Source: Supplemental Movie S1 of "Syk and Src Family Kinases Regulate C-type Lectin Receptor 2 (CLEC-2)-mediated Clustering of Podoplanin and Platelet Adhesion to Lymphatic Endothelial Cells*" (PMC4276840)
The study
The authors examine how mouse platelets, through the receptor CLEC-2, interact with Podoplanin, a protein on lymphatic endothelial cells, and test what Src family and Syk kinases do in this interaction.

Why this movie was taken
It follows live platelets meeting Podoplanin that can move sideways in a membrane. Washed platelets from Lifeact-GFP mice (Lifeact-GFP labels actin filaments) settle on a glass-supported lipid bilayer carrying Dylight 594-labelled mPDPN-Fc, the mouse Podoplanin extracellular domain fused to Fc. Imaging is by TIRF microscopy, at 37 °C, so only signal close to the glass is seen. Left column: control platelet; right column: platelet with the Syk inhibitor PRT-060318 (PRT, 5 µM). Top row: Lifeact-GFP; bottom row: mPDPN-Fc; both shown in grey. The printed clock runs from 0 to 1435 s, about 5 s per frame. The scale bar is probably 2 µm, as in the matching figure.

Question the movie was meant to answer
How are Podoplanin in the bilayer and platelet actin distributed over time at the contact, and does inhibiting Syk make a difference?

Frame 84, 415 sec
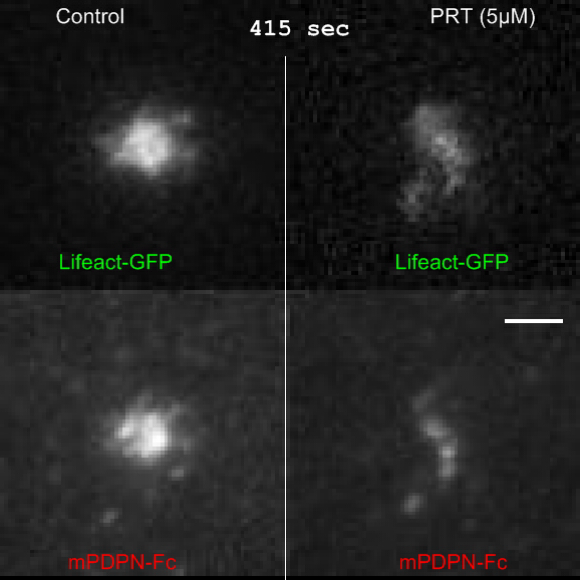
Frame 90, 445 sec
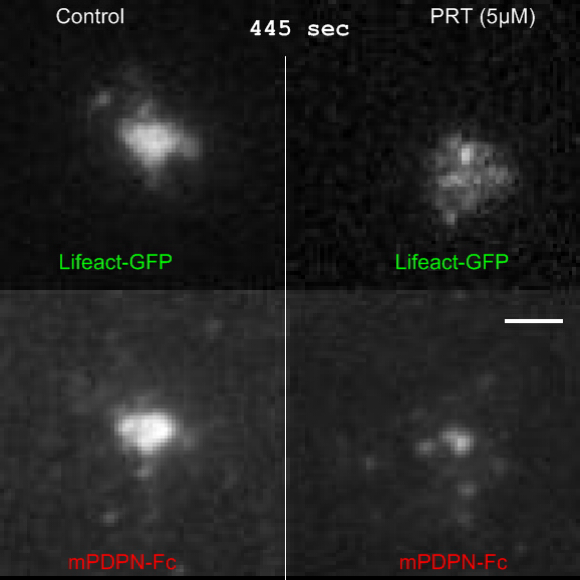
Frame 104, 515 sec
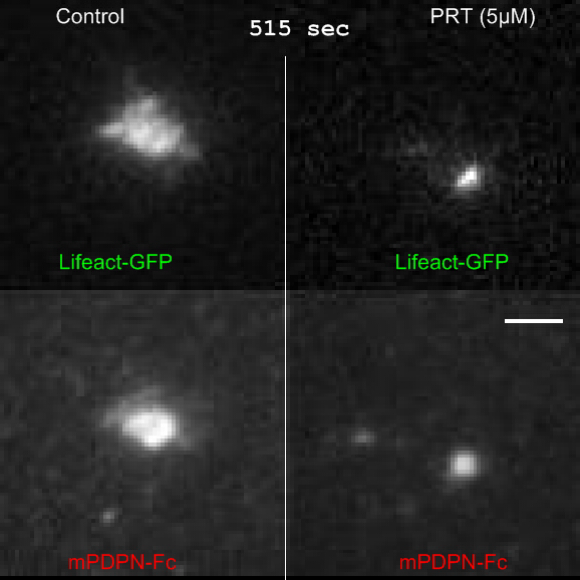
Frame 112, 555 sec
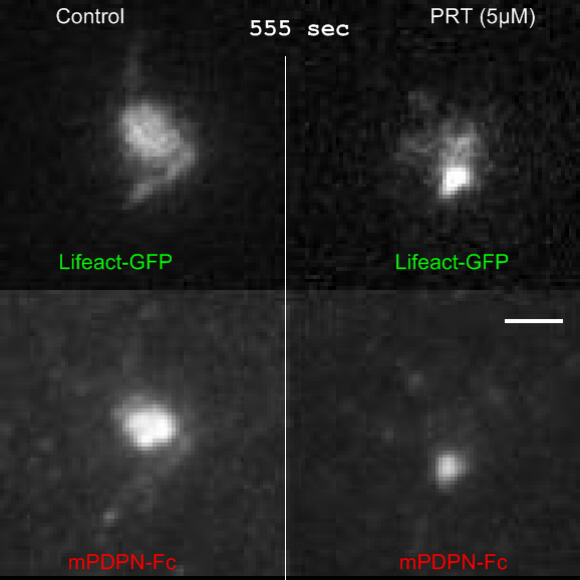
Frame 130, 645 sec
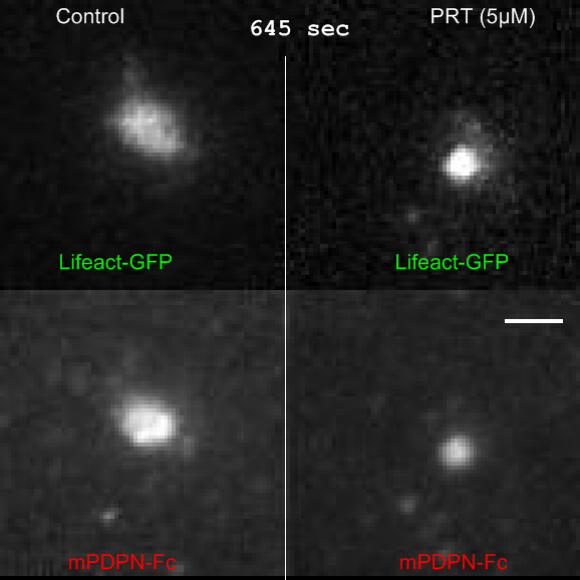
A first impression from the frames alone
The inhibited platelet repeatedly sends an arm to nearly the same place. An actin arm or detached tip recurs on one side at about 490, 610, 780, 815-860, 935-1020, 1060-1145, 1185, 1270, 1350 and 1435 s. Many tips land near a weak Podoplanin spot first clear at about 400-415 s and seen again at several later times. That site lies close to a faint fixed spot present before landing. Unbiased probing would be expected to sample more directions. Inference: residual or immobile ligand, or a stable internal cue such as a bundle base, gives the platelet directional memory without maturing a second adhesion.

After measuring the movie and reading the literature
A Syk-blocked platelet keeps one favoured arm
One platelet with its Syk enzyme blocked showed a thin actin arm on the same side for much of its contact, but the one untreated platelet also had a favoured arm direction, and where an arm moved the ligand signal moved with it.

This rests on one inhibited and one control platelet. Replication, flow and an immobile-ligand test cannot be run with these files, because neither other movie has an actin channel.

The inhibited platelet does have a favoured arm. Lifeact arms appear at lower left, and a polar kymograph around the Podoplanin anchor peaks near 240°. With flanking angles subtracted, that sector is occupied in 105 of 207 frames, and its tip region shifts less than the anchor does.

"Repeatedly sends" overstates it. Between frames 138 and 237 the arm is lost for at most five frames, as one filopodium changing length or leaving the thin illuminated layer would be. Four longer gaps of 11-20 frames could be regrowth. Other directions are also used, and event angles are not significantly clustered in one direction (31 events, Rayleigh p=0.24, scan p=0.09), though they are along an axis.

The control also holds a favoured direction, 120°, in about half its frames. In this movie, then, a stable arm direction does not require Syk inhibition.

Ligand memory is possible but weak. The clearer pre-landing spot lies about 1.4 µm from the tips. A fainter one lies 0.2-0.4 µm away after approximate drift correction, with a 7% chance match. For residual ligand: Podoplanin at the site stays above empty directions in two early gaps (6.8 vs 4.2; 7.2 vs 2.0). Against it: late gaps show little residue, and the tip drifts relative to both bilayer and anchor, so it is neither plainly fixed to the glass nor carried with the body. A fixed spot beside the control platelet was largely without an arm.

The stronger pattern is ligand with the arm. Podoplanin is higher with the arm in 12 of 12 sectors and in 4 of 4 time blocks. For the single moving arm its angle follows Lifeact (34 frames, r=0.81; 82% within 12° versus 35% by permutation). A changing ratio between channels argues that bleed-through is not the whole of it. That arms gather mobile ligand by CLEC-2 is the simplest inference; the mechanism is untested.

Figures 2-7 and 10 of the source were examined, with keyword passages of the text. They show filopodia despite inhibitors and slower clustering, but no arm-direction analysis. The nearest opened study describes persistent platelet filopodia on fibrinogen. This is a modest single-cell instance of familiar filopodial persistence.

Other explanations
(a) The tip adheres to or revisits pre-existing or residual immobile ligand: about 22%. For: 0.2-0.4 µm match to the weaker spot, residual Podoplanin in the two early gaps, tip slower than anchor. Against: the tip also drifts relative to the bilayer estimate (-3.5, -7.6 px per 100 frames; an earlier reading that it moves like the bilayer is withdrawn), scatter is similar against both references, 7.2% chance match, drift correlations only 0.62-0.86, the clearer neighbouring spot is not visited, and late gaps (238-252, 267-281) show little residual ligand (3.1 and 4.1 vs 2.5-2.6).
(b) Syk inhibition itself creates directional memory or blocks maturation: about 5%. Against: 1 of 1 control also has a favoured direction; no arm or tip fate was compared across cells.
(c) Flow or a shared chamber direction: about 7%. The two platelets differ (236° vs 120°), but may be separate recordings, as their drifts differ. Untested.
(d) Artefact: about 6%. No repeated frames, label masked. GFP bleed-through into Podoplanin is not excluded as a minor part, but cannot explain all of it: the Podoplanin/Lifeact contrast ratio at the site falls from about 1.0 to 0.24 between the first and last time blocks (12.4/12.0 to 5.0/20.5).

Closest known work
Nearest opened: PMC4776100 (passages): live platelet spreading with numerous persistent filopodia responding to substrate topography. Same: persistent platelet filopodia. Differs: fibrinogen, structured substrates, no Syk inhibitor, no ligand tracking. What is left as new: a favoured arm on mobile Podoplanin with co-moving ligand, in one cell.
PMC4276840 (source; passages and figures opened): same assay, filopodia despite Syk/Src inhibition; no directional analysis.
PMC5651867 (passages opened): repeated filopodial extension from a tip adhesion; nucleated cells with myosin X, and the second extension turns.
PMC4167701 (search abstract only): filopodial adhesions mature with lamellipodial advance; fibroblasts.
PMC4990172 (search abstract only): CLEC-2/Podoplanin adhesion stabilised by Src/Syk under flow.

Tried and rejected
Fixed threshold above pre-landing level: the growing halo keeps it on; replaced by flank-subtracted contrast. Site path following local maxima: biased towards finding a spot; independent drift estimate used instead. "Tip moves like the bilayer": not supported when tested. Detrended site cross-correlation of Lifeact and Podoplanin: weak, r=0.27 at zero lag, no leader. SykR41A DIC: too blurred to score arms. One kymograph run returned nothing and was rerun.

